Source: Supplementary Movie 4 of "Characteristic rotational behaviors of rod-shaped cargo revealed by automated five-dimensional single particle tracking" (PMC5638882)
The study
The authors develop a microscopy method to follow the position and orientation of single gold nanorods, and use it on transferrin-coated nanorods (40 × 80 nm in most experiments) interacting with living A549 human lung cancer cells.

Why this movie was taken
It is one of several clips following a single nanorod on one cell. The cells were transfected with EYFP-tagged clathrin light chain, which reports clathrin in epifluorescence. One grayscale view is toggled between DIC (differential interference contrast, showing cell relief and nanorod) and fluorescence while the camera records continuously at 32 frames per second; 196 frames would be about 6 s if none were dropped. Displayed fluorescence images are 5-frame rolling averages. In DIC a nanorod appears bright, dark or half-and-half depending on its orientation. The paper places the nanorod on the left, beside a cell feature on the right; this is probably the pair of small spots just below the centre. No clock or scale bar is visible in the supplied frames.

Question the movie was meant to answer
Is there EYFP-clathrin signal at the nanorod's position, and how do the DIC and fluorescence views compare there?

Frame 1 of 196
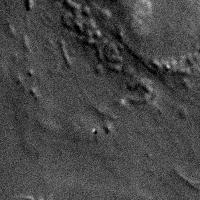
This A549 cell takes up iron through transferrin receptors, and the experiment uses that route by presenting transferrin on a gold nanorod. In other work, AP2 adaptors gather these receptors into patches of plasma membrane, where clathrin triskelia assemble a curved coat. Dynamin then cuts the bud free and the coat falls off, usually within tens of seconds to a few minutes. A 40 × 80 nm rod is small enough for a clathrin-coated vesicle, though several transferrins could bind several receptors and slow its uptake. EYFP-clathrin light chain will report whether clathrin is at the rod; a clip of about 6 s can test that association but hardly follow a whole uptake event.

The cell is now seen in DIC, so clathrin is not yet visible. Granular organelles crowd a band beside a smoother region, possibly the nucleus, while the flatter cytoplasm holds sparse granules and thin, elongated structures, perhaps mitochondria or surface ridges. The probable nanorod lies over this thin part, next to a cell feature that could be a vesicle. The rod is half bright, half dark, with its shading reversed relative to its neighbour's, which fits orientation-dependent scattering by gold. One frame cannot show whether it is bound, rotating or already internalised.

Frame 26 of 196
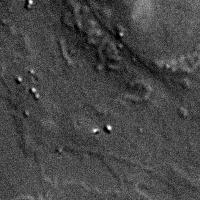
The nanorod keeps reorienting while staying beside the same cell feature, which fits a rod tethered to the cell rather than one drifting away. Its bright and dark halves swap within the first few frames, then largely swap back by the current frame, while the neighbour's shading keeps its direction; at about 0.8 s in all, these turns are real rotation if the rod is correctly identified. A rod free in water should tumble within milliseconds, so shading that persists between swaps suggests hindered rotation, probably by a few transferrin–receptor bonds on the mobile membrane. A loose fit inside a vesicle remains possible.

The focal plane shifts midway, so the sudden sharpening of granules in the thin cytoplasm and fading of the crowded band are not organelle movement. The rod's latest reversal follows that shift, making focus a less likely cause. The sharper neighbour is probably a vesicle or lipid droplet. Clathrin remains unseen in DIC, so the rod's rotation cannot yet be tied to a coated pit.

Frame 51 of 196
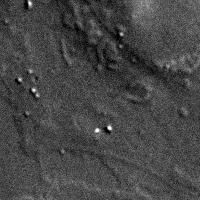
The nanorod is still turning without leaving its place on the cell, and it seems to dwell in orientations rather than spin steadily. Its bright and dark halves swap within about 0.1 s, stay broadly in that order for roughly 0.4 s, then give way to an almost wholly bright rod that persists to the end. In DIC of gold rods, mostly bright means the long axis lies near one of the two polarisation directions, whereas half-and-half means an oblique or upright rod. The neighbour keeps its shading, which favours rotation over focus change. Transferrin–receptor bonds shifting or re-forming could produce such dwells, though turns between sampled frames could be missed.

Nearby, one small granule below the rod shifts by less than its own width while another, in the upper granule cluster, moves the opposite way, so this is not stage drift. They are probably vesicles jostled by motors or the cytoskeleton. Clathrin remains unseen in DIC, so a coated pit is neither supported nor excluded.

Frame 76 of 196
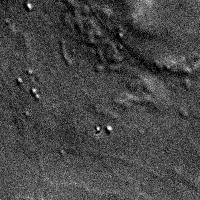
The nanorod leaves its bright orientation and resumes turning, still held beside the same cell feature. It stays almost wholly bright for about 0.35 s, becoming slightly more compact partway, then turns half bright and half dark within about 0.03 s. Its bright side next moves to the side away from the neighbour and stays there for roughly 0.2 s, before the halves swap and the rod ends as a small bright spot with a dark crescent below it. The neighbour's shading barely changes, so the rod's long axis has probably swung to oblique or more upright angles and turned between them. The bright dwell was therefore a pause, not final immobilisation; this fits a few flexible transferrin–receptor links, although confinement in a loose vesicle could look similar.

In the last 0.2 s the image grows grainier and broad shading spreads beside the ring-like structure, while the granules keep almost full contrast and their places. Changing illumination explains this better than focus or remodelling, and the final crescent may be partly optical. Clathrin remains unseen in DIC.

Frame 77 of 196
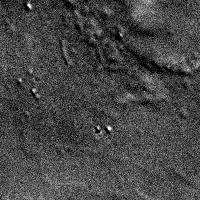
The nanorod stays beside its neighbour, consistent with tethering or confinement, but this single step, about 0.03 s if no frame was dropped, does not establish another turn. Its bright spot and dark crescent become a dark core flanked by small bright lobes, while the neighbour keeps its bright–dark order. A small further rotation is plausible, since even a hindered rod can turn that fast, but the illumination is changing and the grain is rising, and altered lighting can also split a small scatterer's image into lobes. The larger neighbour, probably a vesicle or lipid droplet, would be less affected, so it is a weaker control here than before.

The cell itself shows no clear response. Small granules and the organelle-rich band lose some contrast together while broad shading strengthens, too fast and too widespread for remodelling or transport. Clathrin is still unseen in DIC, so its presence at the rod remains untested.

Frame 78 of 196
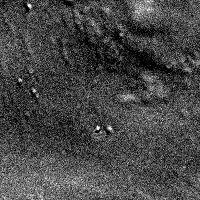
The nanorod remains beside its neighbour on the cell, and no lasting new orientation can be claimed. Its lobed pattern has given way to a bright spot above a dark crescent, much as it looked two frames ago. A hindered rod can wobble that quickly on a few transferrin–receptor links, but faint arcs now lie just below it and the lighting is changing quickly, so optics could explain much of the change. The neighbour keeps its bright–dark order, which weakly favours some real rotation.

The cell shows no resolvable response in about 0.03 s. Fine lines in the thin cytoplasm sink into a much coarser grain, while the larger granules keep their places and most of their contrast. Broad shading deepens across the whole field at the same time, as expected if transmitted light is falling, perhaps because the view is about to be switched. Relief shading persists, so the brighter patches beside the band cannot be read as clathrin, and its presence at the rod remains untested.

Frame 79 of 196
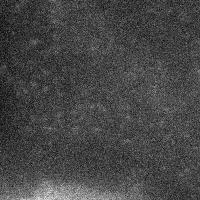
The cell's clathrin is now visible: the view has switched to fluorescence, so EYFP-clathrin light chain replaces relief as the source of contrast. Clathrin appears as dim, scattered puncta over a diffuse haze, as expected if some triskelia are assembled into coated pits or vesicles and the rest are a soluble pool blurred by out-of-focus light. The broad glow along the lower edge is too diffuse to be single pits; it lies beyond a dim strip, about where DIC showed another ruffled margin, so it is probably a brighter neighbouring cell.

A punctum lies within about a third of the rod's spot width of where the nanorod was last seen clearly, and none lies at its neighbour. It is faint in this low-contrast view but already among the strongest puncta and well above the noise. A coated pit there is plausible, but the spot must persist before it counts as association, and chance overlap or light from the gold would need excluding. The switch also supports an optical cause for the late DIC fading, and the rod's orientation can no longer be read.

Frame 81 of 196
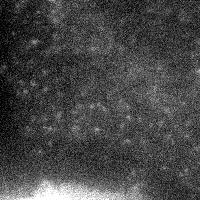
The cell's clathrin puncta stand out more clearly, but over about 0.06 s they have not visibly moved or assembled. Faint spots seen at the switch sharpen in place while the bright area at the lower edge intensifies and the darkest regions deepen, all by about the same factor. Coat growth in other cells takes tens of seconds, so this shared gain is almost certainly the light path finishing its switch, as the first, nearly unlit exposures drop out of the five-frame average, not clathrin recruitment.

The spots now look more like discrete coated pits or clathrin-bearing endosomes, including a small cluster in the peripheral cytoplasm and a short arc near the cell's middle. The punctum near the nanorod's last position remains and is one of the two strongest, which strengthens the case for a clathrin structure there. Averaged frames share raw images, however, so this is not independent proof of persistence. Chance overlap remains possible, as does light from the gold, and the fluorescence cannot show whether the rod has stayed put.

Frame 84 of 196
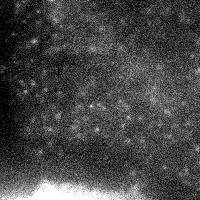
The cell's clathrin structures hold their positions over about 0.09 s, as expected for coated pits anchored to the plasma membrane or for slow endosomes, since coat assembly and vesicle transport would barely register in this time. The peripheral cluster and the short arc keep their layout while the diffuse haze between them grows darker and the spots become more compact. Weak puncta emerging in several places at once, as well as one spot of the arc standing out more, therefore probably reflect steadier illumination and lower noise rather than new coats.

The punctum near the nanorod's last position stays put and is among the most distinct in the cell. Each view averages five exposures, and this one shares none with the first fluorescence view, so persistence is better supported than before. That favours a real local source, probably clathrin, but light from the gold and chance overlap remain possible until DIC shows the rod's position again.

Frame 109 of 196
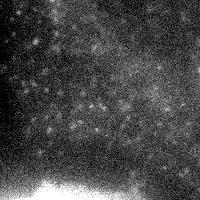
The clathrin structure near the nanorod's last position lasts through this 0.8 s, as expected for an assembled coat or clathrin-bearing endosome rather than a passing cluster of triskelia. Its punctum stays in place while its brightness flickers, ending slightly dimmer but still above the haze. With 5-frame averages, several intervals here share no raw images, so persistence is now well supported. The dimming is no larger than the flicker and gives no evidence of coat growth or uncoating.

Elsewhere most of the arc and peripheral cluster keep their layout, consistent with coats held at the membrane. A few peripheral spots shift by about their own width or less, probably from small membrane or endosome movements, though noise limits that reading. Some weak puncta beyond the rod fade as others sharpen, so slight defocus, bleaching or noise is likelier than coordinated uncoating. Whether the rod still occupies the punctum remains untested without DIC.

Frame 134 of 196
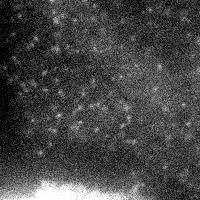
The cell's clathrin structures probably lie at several depths, and a late change of focus brings a different set into view. The arc stays bright for most of this 0.8 s, then dims within about the last 0.25 s, while spots between the arc and the cell periphery, and others beyond the rod, sharpen. In other cells, uncoating takes seconds and coat growth longer, so simultaneous loss and gain argue against both. Coats on the upper or lower membrane and on endosomes would give such a layered pattern.

The punctum near the nanorod's last position stays in place through this change, only somewhat softer at the end, which continues to favour a stable local source, probably a clathrin structure. One bright peripheral punctum becomes elongated early and ends as two close spots. Movement of a small endosome, or two neighbouring coats coming into focus, could explain this; fission is not shown. Without DIC, the rod's own position remains unknown.

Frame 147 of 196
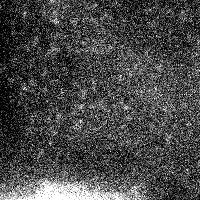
The cell's clathrin structures last until just before the current frame, and their sudden fading is almost certainly not uncoating. Puncta across the whole cell sink into coarse grain within about 0.06 s, while the diffuse haze and the bright area at the lower edge keep their layout. Uncoating in other cells takes seconds and is not synchronised, so the display now probably shows one exposure instead of an average, perhaps just before DIC returns.

Before that, some spots of the arc partly recovered, though its two brightest stayed well below their earlier level, which fits focus rather than coat loss. A close peripheral pair, probably the one noted earlier, becomes a single elongated spot within about 0.3 s. This argues further against fission and fits a small moving endosome passing near another structure, though merging is not shown.

The punctum near the nanorod's last position stays in place for about 0.2 s, then falls to roughly 55% of its brightness over the next 0.16 s, before the grain appears. Two other puncta nearer the periphery dim alongside it while most hold steady, so a local focus difference is likelier than the start of uncoating, which cannot be excluded. Its earlier persistence stands, but the rod is still unseen.

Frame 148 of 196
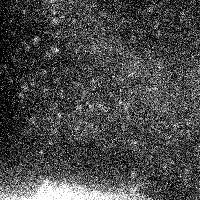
The cell's clathrin structures show no resolvable change over about 0.03 s, and the general fading is still best read as a loss of averaging rather than uncoating. The fine grain is wholly redrawn in one step, whereas successive 5-frame averages would share most of their raw images, so the display now shows single exposures.

Sightings in these two frames are therefore independent. A few peripheral puncta recur in place, one pair standing out more clearly, and a short row of spots near the cell's middle re-emerges, as expected if the coats persist beneath the noise. Other spots weaken at the same time, but photon noise accounts for such scattered gains and losses better than coats forming or dissolving.

At the nanorod's last position a weak brightening recurs in both exposures. Alone this one is hardly above the grain, but taken together they exceed about 99% of empty places nearby, so some clathrin signal probably persists there. DIC has not returned, leaving the rod's position untested.

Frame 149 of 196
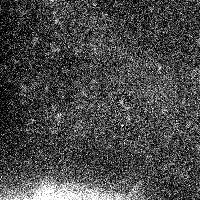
The cell's clathrin structures show no resolvable biological change over about 0.03 s. The short row of spots near the cell's middle, which had re-emerged in the last frame, sinks back into the grain, and several peripheral puncta weaken. The bright area at the lower edge also shrinks and becomes more speckled. The grain itself is no coarser than before, so this is not a further loss of averaging; a shared loss across such different structures in one step fits falling excitation or stray light from a switching light path far better than uncoating, which takes seconds in other cells.

Several puncta still recur in place above the noise, including one in the cytoplasm peripheral to the row and one beyond its other end, which supports coats or endosomes persisting beneath the grain. The small, sharp spots that stand out beyond the row mostly fall on puncta seen throughout the fluorescence view, so they are survivors rather than new coats. The signal at the nanorod's last position is too weak to judge in this exposure, and its association with the rod remains untested until DIC returns.

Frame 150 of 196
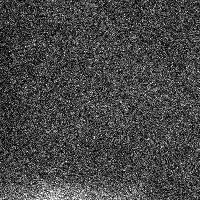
The cell's clathrin has almost dropped out of view, but nothing biological could clear it this fast. In about 0.03 s the puncta that had still recurred sink into the grain, including the one peripheral to the short row and the sharp ones beyond it, and the bright area at the lower edge dims to a faint glow in the same place. Pits, endosomes and that broad glow, probably a neighbouring cell, would not lose EYFP signal together; uncoating would also leave the released light chain glowing in the cytosol.

All these structures fall to less than half of their previous contrast together, so the cause is the light: weaker excitation, or transmitted light starting to swamp it, as the view switches. No DIC relief is visible yet, so neither clathrin nor the nanorod can be assessed at the rod's last position.

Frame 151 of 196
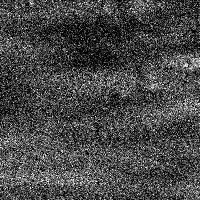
The cell has probably passed out of the fluorescence view, so the new broad pattern should not be read as clathrin moving. Within about 0.03 s the clathrin-rich glow at the lower edge disappears, while wide dark and bright bands appear across the cell where there was nearly even grain. Clathrin could not redistribute over such distances in one frame, and coats would give compact puncta rather than bands. Weak transmitted light returning is likelier; broad shading also grew over the cell as DIC was lost, which supports the view that the preceding dimming was a change of light rather than uncoating.

The bands may mix cell relief with uneven illumination, the dark area perhaps overlying the thick organelle-rich region, but no granule or organelle is clearly resolved. Neither the nanorod nor its neighbour stands out reliably from the grain, so whether the rod still sits where the clathrin punctum persisted must wait for a clear DIC image.

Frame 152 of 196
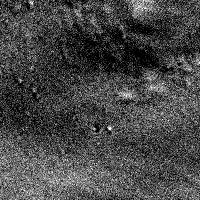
The nanorod is back in view and still sits beside its neighbour on the cell, so it was held at or near this site through roughly 2.3 s of fluorescence. Cell relief re-emerges within about 0.03 s, with the thick organelle-rich band and scattered granules at the cell periphery, confirming a return to DIC and supporting the reading of the broad bands as partly cell relief.

The rod is half bright and half dark, while its neighbour shows a bright spot with a dark edge in a different direction, which fits an oblique or upright rod. It looks different from the last DIC views, so it probably turned while tethered or confined, although the views on both sides of the switch are noisy and unevenly lit.

Finding the rod in place strengthens its association with the persistent clathrin punctum, since both occupied the same site to within about half the rod's spot width. Chance overlap, light from the gold and an unseen excursion remain possible, and uptake is not shown.

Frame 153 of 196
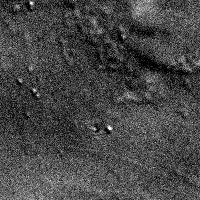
The nanorod shows no resolvable new turn in this step of about 0.03 s and stays beside its neighbour. Its bright and dark halves keep their order in a second, clearer DIC view, so the oblique or upright orientation seen at the return is less likely to be noise. A freely tumbling rod would blur through many orientations in this time, so a few transferrin–receptor links or a confining vesicle still explain it better. The neighbour's shading now runs roughly opposite to the rod's and matches that of nearby granules, as expected of a vesicle or lipid droplet. Faint arcs beside the rod show that the lighting has not fully settled.

The granules in the peripheral cytoplasm and the dark border along the organelle-rich band, possibly the nuclear edge, sharpen without clear displacement. This simultaneous gain reflects clearing DIC, not remodelling. The rod remains near the earlier clathrin punctum, but DIC cannot show whether clathrin is still there.

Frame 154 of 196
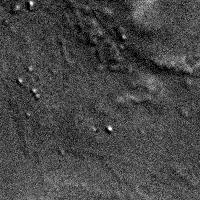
The nanorod stays beside its neighbour but scatters with weaker contrast than about 0.03 s ago, so a small turn is possible but not established. Its bright half dims and the dark half beside it shrinks to a thin edge, while the neighbour and the peripheral granules become crisper. A general loss of contrast therefore cannot explain the fading. A gold rod tilting upright shows mainly its weaker short-axis scattering and would dim like this, as a flexibly tethered or loosely confined rod could. However, the grain is falling and the faint arcs around the rod have gone as the lighting settles, so part of its earlier contrast may have been noise or optics.

The rest of the cell gains definition without clear displacement: fine lines return in the thin cytoplasm and patches beside the organelle-rich band change shading, too widely and quickly for remodelling. The rod's site still matches the earlier clathrin punctum, but DIC adds nothing about the coat itself.

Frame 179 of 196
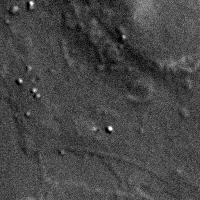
The nanorod keeps reorienting while held beside its neighbour, and this is now better evidence of rotation because the view has settled. Grain and uneven shading clear within about 0.1 s, and the thin cytoplasm's lines, the ring-like structure and the granules then barely change over the remaining 0.65 s or so. The neighbour keeps its shading throughout, yet the rod's small bright and dark parts rearrange repeatedly: a weak, mixed pattern gives way to bright and dark halves for much of the first half-second, then the bright part moves to the side away from the neighbour, briefly returns to a mixed pattern, and ends there as a modest, mostly bright spot. The rod has probably swung between oblique, fairly upright angles, as a few transferrin–receptor links or a loose vesicle would allow. Its contrast stays about half of that before fluorescence, or less, while its neighbour's is nearly unchanged, so the exact sequence is uncertain and a small height difference could add to the weakness.

Most granules stay in place, so the cell shows no local transport that would carry the rod away. The rod still occupies about the site of the earlier clathrin punctum; if that is a coated pit, it has not visibly immobilised the rod, and internalisation is not shown.

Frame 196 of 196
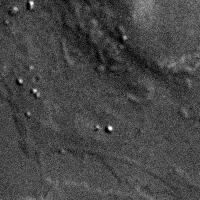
The nanorod again alternates between turning and pausing while held beside its neighbour, so it remains rotationally mobile to the clip's end. Over about 0.5 s its weak signal becomes mixed, then divides into bright and dark halves, then rises to a strong, almost wholly bright spot lasting about 0.25 s before falling within about 0.1 s to a faint bright–dark pair. The neighbour barely changes, so the long axis probably swung near a polarisation direction, dwelt there and left it. Slight softening of the thin cytoplasm's lines at the end means focus may add to the final dimming, but not to the earlier brightening.

The bright dwell allows a fair comparison with the one before fluorescence: the rod now sits roughly three-quarters of its spot width nearer the organelle-rich band, although the granules moved slightly the other way. Changing lobes could account for part of this, but a small displacement of the rod within its site is likely; directed transport is not shown. Flexible transferrin–receptor links or a loose vesicle still fit. Overall, the rod and a persistent clathrin punctum shared about one site, supporting association with clathrin, but not proving that this coat holds the rod or takes it up.

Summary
A549 cells take up transferrin through its receptor, and in other work clathrin coats gather and internalise these receptors. Here the transferrin-coated nanorod stayed beside one cell feature, probably a vesicle or lipid droplet, while turning. From 0 to 2.4 s in DIC (frames 1–78) its bright and dark halves swapped, paused, stayed almost wholly bright for about 0.5 s (frames 45–62), then turned again, while the neighbour kept its shading order. A few flexible receptor links, or a loose vesicle, could allow this.

From 2.4 to about 4.7 s (frames 79–150), fluorescence showed EYFP-clathrin in scattered puncta over haze. One punctum stayed at about the rod's site, flickering without net growth until about frame 140. It then dimmed to roughly 55% by frame 145 along with two other puncta, probably through focus; the beginning of coat loss cannot be excluded. The later cell-wide fading came from imaging, not uncoating.

DIC relief returned at about 4.7 s (frames 151–152) with the rod at about the same site. It again turned and paused until 6.1 s, ending up to about three-quarters of its spot width nearer the organelle-rich band. Internalisation was not shown.

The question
Yes, there is EYFP-clathrin signal at about the nanorod's position. A compact punctum, among the brightest of about 100, is already clear of the noise in frame 79 and persists through about frame 140; weak signal probably remains in the single exposures of frames 147–148. It lies within about a third of the rod's spot width of the rod's DIC position before the switch and about half a spot width afterwards, whereas the neighbour has no match. Only about one random place in twenty in this part of the cell lies within half a spot width of any punctum, so chance overlap is unlikely but not excluded. DIC thus reports the rod's orientation and fluorescence the clathrin, with the two agreeing in place.

Light from the gold is also unlikely: in Supplementary Movie 6, which appears to follow the same rod in the same cell, the rod's site has no comparable punctum, and its description says the clathrin coat has disassembled. The authors describe the structure here as a coated pit. The views are sequential, however, so this clip supports co-location but does not show that the pit holds the rod or takes it up. Frames 149–151 are too noisy to help.

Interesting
1. The rod turns and pauses in DIC before and after clathrin is seen at its site (frames 51–76, 179–196). A coat may hold the rod's position while loose receptor links leave it free to rotate. Confidence is moderate for rotation, low for cause. Varying transferrin density, and simultaneous DIC and fluorescence with and without dynamin inhibition, would test this.

2. Some clathrin puncta form a short arc, whose brightest spots dim as many other puncta sharpen near frame 130. Coats may lie at different heights, perhaps along a membrane ridge or around an organelle. Confidence is moderate for depth, low for the structure. Z-stacks or TIRF with membrane and endosome markers could distinguish them.

3. A peripheral clathrin spot elongates into two, and what is probably the same pair later becomes one elongated spot (frames 109–147). A small endosome may be passing another structure; merging and fission are unproven. Confidence is low. Faster, brighter imaging with Rab5 or AP2 markers would separate endosomes from pits, and microtubule depolymerisation would test transport.

